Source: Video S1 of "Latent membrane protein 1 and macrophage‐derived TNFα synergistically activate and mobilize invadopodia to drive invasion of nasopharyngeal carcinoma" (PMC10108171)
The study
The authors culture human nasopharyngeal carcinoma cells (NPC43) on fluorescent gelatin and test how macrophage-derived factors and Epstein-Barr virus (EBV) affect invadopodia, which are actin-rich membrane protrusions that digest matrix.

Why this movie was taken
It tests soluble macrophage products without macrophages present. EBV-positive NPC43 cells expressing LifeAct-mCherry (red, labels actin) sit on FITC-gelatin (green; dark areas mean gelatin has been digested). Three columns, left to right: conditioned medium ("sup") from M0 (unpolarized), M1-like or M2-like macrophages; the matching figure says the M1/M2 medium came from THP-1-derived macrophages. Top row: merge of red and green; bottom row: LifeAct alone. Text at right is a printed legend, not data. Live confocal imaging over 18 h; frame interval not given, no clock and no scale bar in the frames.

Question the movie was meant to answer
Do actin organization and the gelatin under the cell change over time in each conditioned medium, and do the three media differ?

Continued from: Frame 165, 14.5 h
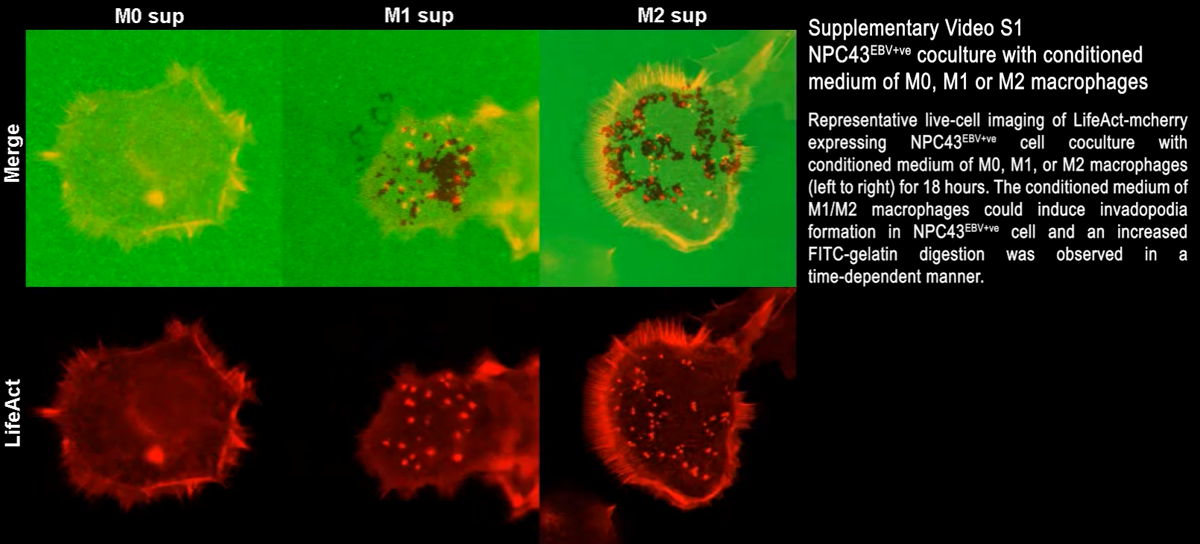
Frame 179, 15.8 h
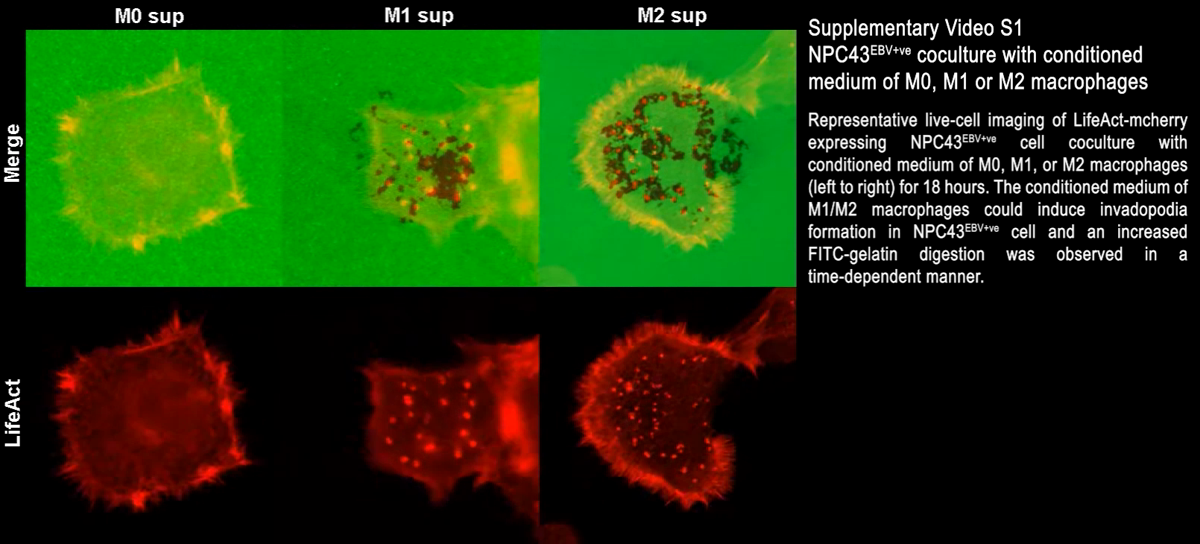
The M2 cell abruptly withdraws the flank that spread toward its neighbour, between 14.7 and 15.0 h, leaving a deep notch and only a narrow connection near the neighbour's tip. Tension probably outweighed adhesion there. Holes made under that flank now lie on bare gelatin without LifeAct puncta and barely enlarge by 15.8 h, so degradation again seems to stop once the cell leaves. Many cores under the remaining cell hold position and keep widening their holes, so anchorage does not prevent local retraction. The lower lobe's smooth actin arc becomes spiky by 15.0 h, so it was transient. Its young puncta become degradative: small holes open beneath or beside them by 15.3 to 15.5 h and are distinct by 15.8 h, again only about an hour after the cores gathered.

The M1 cell keeps almost the same puncta pattern while its margin becomes concave between pointed corners, suggesting tension. Dense actin builds at the neighbour contact by 15.6 to 15.8 h. The main patch hardly grows, while the small separate holes go on enlarging.

The M0 cell loses its interior spot by 14.7 h without leaving a hole, favouring a transient actin cluster over a degrading core.

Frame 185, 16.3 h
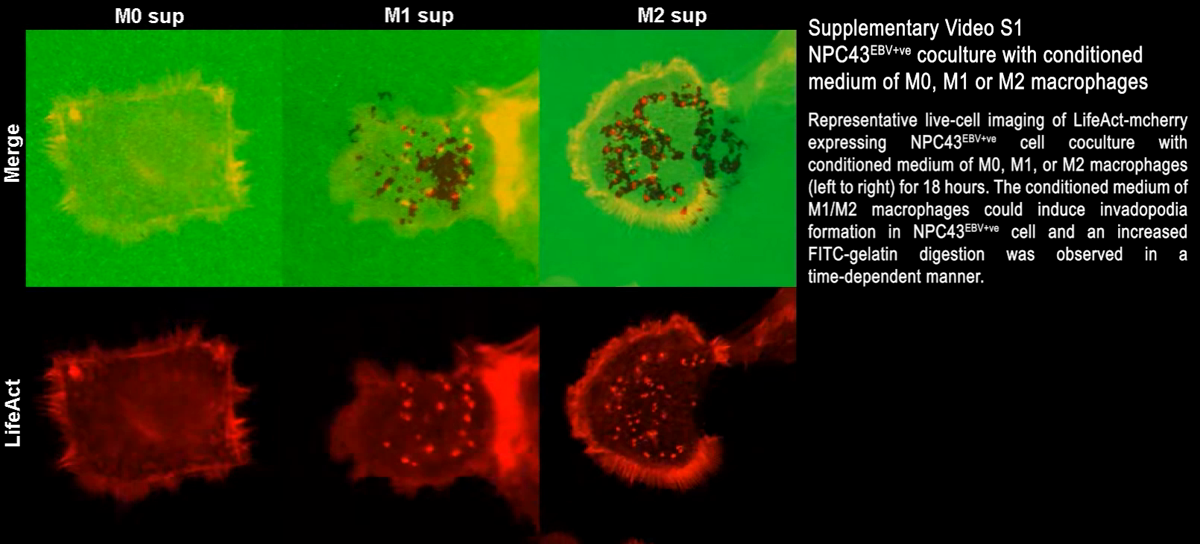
The M2 cell is rounding up its lower lobe while keeping its ventral cores in place. The lobe's pointed tip draws in by about 16.0 h. A dense actin band builds along that edge by 16.1 h, then spreads into a fringe of closely spaced parallel spikes by 16.3 h, probably a switch from local contraction to renewed filopodia-like assembly. The lobe's small holes persist as its edge passes over them, but hardly grow. Some of their puncta are lost or hidden under the new actin band, so cortical reorganization may interrupt young invadopodia more easily than old ones. Holes on the vacated flank do not visibly enlarge.

The M1 cell replaces its concave edge with broad lobes that extend and retract within minutes, while its puncta and patch hardly change. LifeAct signal at the neighbour intensifies sharply from 16.1 h, probably as a thicker or actin-rich part of that cell presses against the contact.

The M0 cell squares up with straighter edge bundles. A corner actin spot at 16.3 h sits over intact gelatin and is probably cortical.

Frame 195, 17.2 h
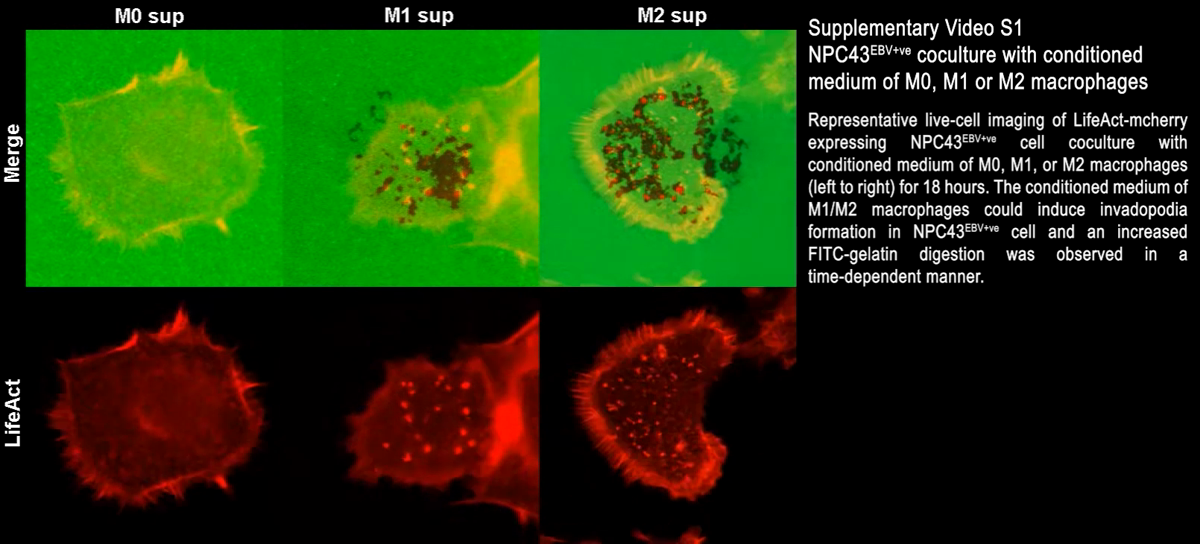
The M2 cell is polarizing into a crescent: it extends spiky protrusions around its convex margin while the vacated side stays concave and largely free of spikes. The fringe that began on the lower lobe becomes nearly continuous along the outer rim by 17.2 h, probably through formin- or Ena/VASP-driven filopodia-like assembly. The lobe also lengthens, and fine LifeAct puncta appear near its tip at 17.2 h, perhaps new cores. The lobe's small holes persist but barely grow. The neighbour's tip dims and thins from 16.9 h, yet a narrow link to the M2 cell remains, so the contact is weakened rather than lost. Older cores still hold position.

The M1 cell's puncta and patch hardly change. The neighbour's intense LifeAct signal narrows to a compact focus at the contact by 17.0 to 17.2 h, so much of that accumulation was transient.

The M0 cell pushes out the flank opposite its former corner spot from 16.9 h, then rounds it. That spot vanishes without leaving a hole, supporting a cortical origin.

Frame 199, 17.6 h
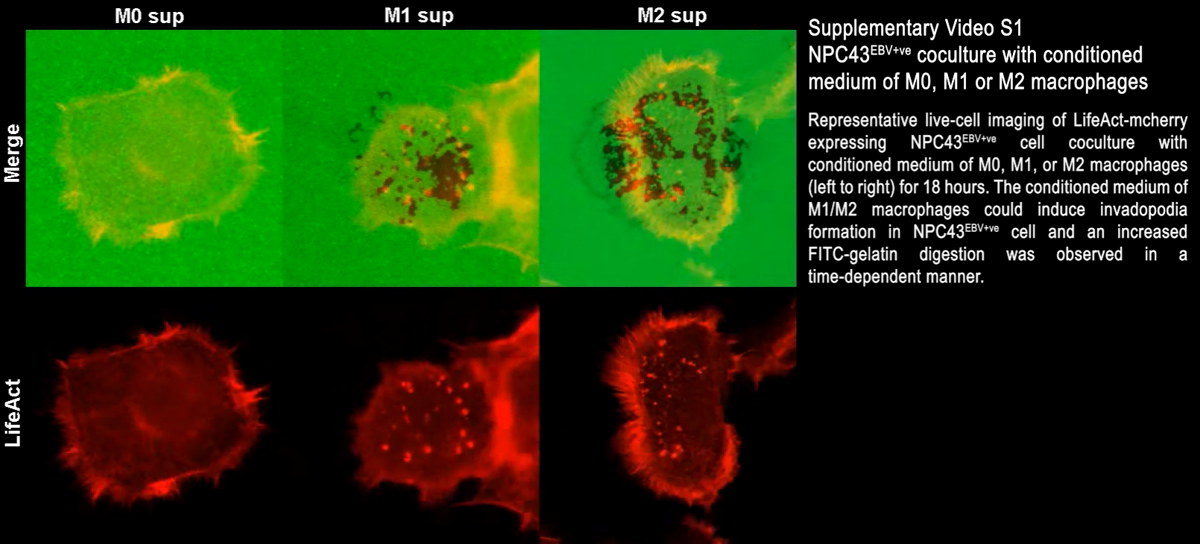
The M2 cell abruptly collapses its spiky outer side, so that fringe was not a lasting leading edge. Between 17.3 and 17.4 h its convex margin pulls inward, leaving a faint footprint, and by 17.6 h it is indented. A broad belt of radial LifeAct fibres replaces the narrow rim, probably retraction fibres and compressed cortex under actomyosin tension. The opposite, formerly concave side straightens and edges back over some vacated holes, perhaps because tension released on one side lets the other spread; it is too early to call this a change of direction. The neighbour's tip brightens again and stays connected at 17.6 h. Many fine central puncta disappear, but larger ones persist near the retracting edge and in the lobe, so anchorage is selective. Older holes become partly exposed without visibly enlarging.

The M1 cell keeps its puncta and patch, while the neighbour's focus dims and spreads into a band. The M0 cell shifts small edge patches over intact gelatin.

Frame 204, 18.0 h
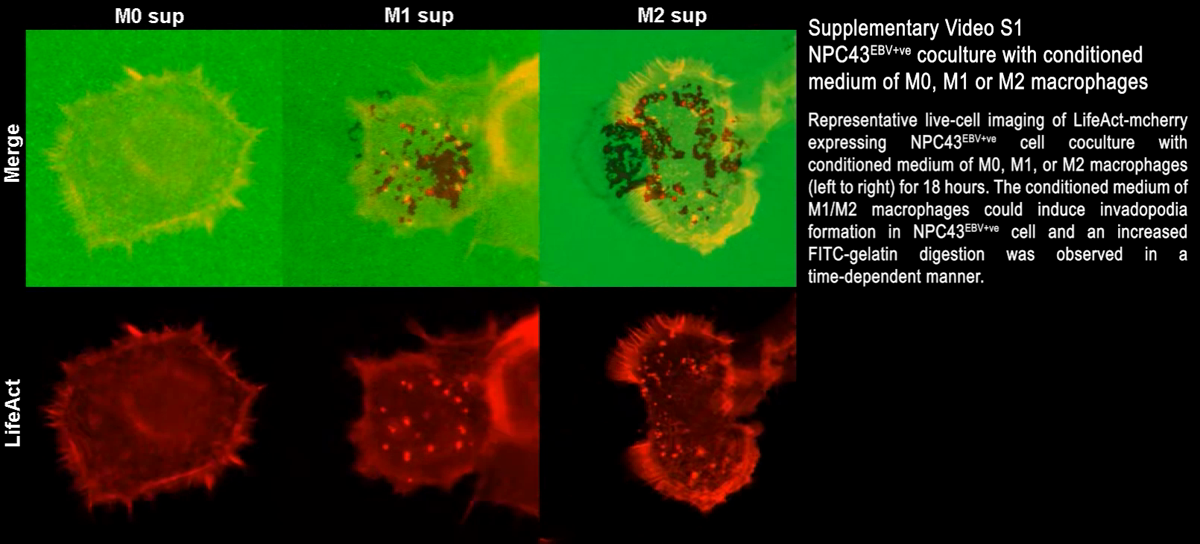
The M2 cell is dividing its cortex into two spiky lobes joined by a narrow waist. By 17.7 h its outer flank has lost the radial actin belt and become a thin, smooth concave edge, probably under actomyosin tension between two adherent lobes. The opposite side also indents beside the neighbour contact, which broadens by 18.0 h. Both sides are therefore drawn in, rather than the cell moving one way. Puncta line the retracted edge and increase in the lower lobe, where digestion remains sparse. The newly exposed holes carry no puncta and do not visibly enlarge in this short time, in keeping with cell-bound protease.

The M1 cell sharpens its smooth margin into pointed corners as actin at the contact dims, yet its puncta and patch persist. The M0 cell disperses its edge patches into spikes around the periphery.

Over 18 h, sustained digestion started earlier in M1 medium, cleared about twice the area in M2 and never became visible in M0. This fits an effect of M1/M2 soluble factors, but one cell per medium cannot establish it.

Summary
Invadopodia join actin assembly to local proteolysis: in other cancer cells, actin cores gain matrix-degrading ability late, as they recruit and activate MMPs [PMC5955141], and degradation depends on MT1-MMP carried to them in vesicles [PMC3667784]. Here LifeAct puncta generally preceded gelatin holes. The M1 cell began with a central cluster, opened a pinpoint hole by 1.1 h and widened its digestion into a ragged patch by 4.4 h. It made holes near its margin from about 5.6 h, and from about 8.5 h opened many small holes under persistent puncta while the main patch levelled off. The M2 cell held many puncta from the start, showed steady specks from 3.6 h and holes from about 5.6 h that spread fast after 6.1 h and joined into tracks. Puncta added at 9.4 to 9.8 h and at about 14.3 h opened holes within about an hour. The M0 cell kept rebuilding spikes, patches and edge bundles over intact gelatin. The M2 cell withdrew one flank at 14.7 to 15.0 h and its opposite side from 17.3 h, ending as two lobes. Many cores stayed in place, though some moved or turned over within an hour, and exposed holes remained as lasting scars.

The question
Partly. Actin and gelatin clearly change over time, and these three cells differ. At 0.0 h all three films are essentially intact. By 7.1 h the M1 and M2 cells have holes beside puncta, while the M0 cell does not, and that difference lasts to 18.0 h. Sustained digestion appeared first in M1 medium, although a pinpoint dark spot flickered at one M2 punctum at 0.0 and 0.6 h. The M2 cell overtook the M1 cell at about 8.3 h and ended with about twice its cleared area. In a companion movie of the study a vehicle-treated cell also left its gelatin intact, like the M0 cell. The movie does not show that the media caused the difference: each has one cell, puncta preceded filming in two, neighbours later made contact, and baseline gelatin fluorescence differed. Ranking M1 against M2 would need many cells, normalized gelatin loss and a parallel unconditioned-medium control.

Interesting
First, the delay from core to hole shortened in the M2 cell, from hours for its first puncta to about 1 h for both later sets. Protease delivery may be limiting at first and then become readily available, though bright actin can hide a very small hole. I am fairly confident of the shortening in this cell, not of its cause. Imaging tagged MT1-MMP with LifeAct, with and without an MMP inhibitor, would test it.

Second, exposed holes stopped growing. Holes the M1 cell abandoned stayed the same size and only partly cleared for over 6 h, and those on the vacated M2 flank grew by at most about a tenth in 2.3 h. This favours cell-bound over freely diffusing protease. MT1-MMP knockdown, or gelatin exposed to cell-free used medium, would test it.

Third, after about 7 h the M1 cell moved its digestion from one patch to many separate cores: the patch gained mainly by merging with neighbouring holes, while small holes multiplied, and total cleared area still rose by about half. Cores over the patch may simply have no gelatin left to clear. Thicker gelatin and a live protease-activity reporter could separate exhaustion of substrate from loss of activity.

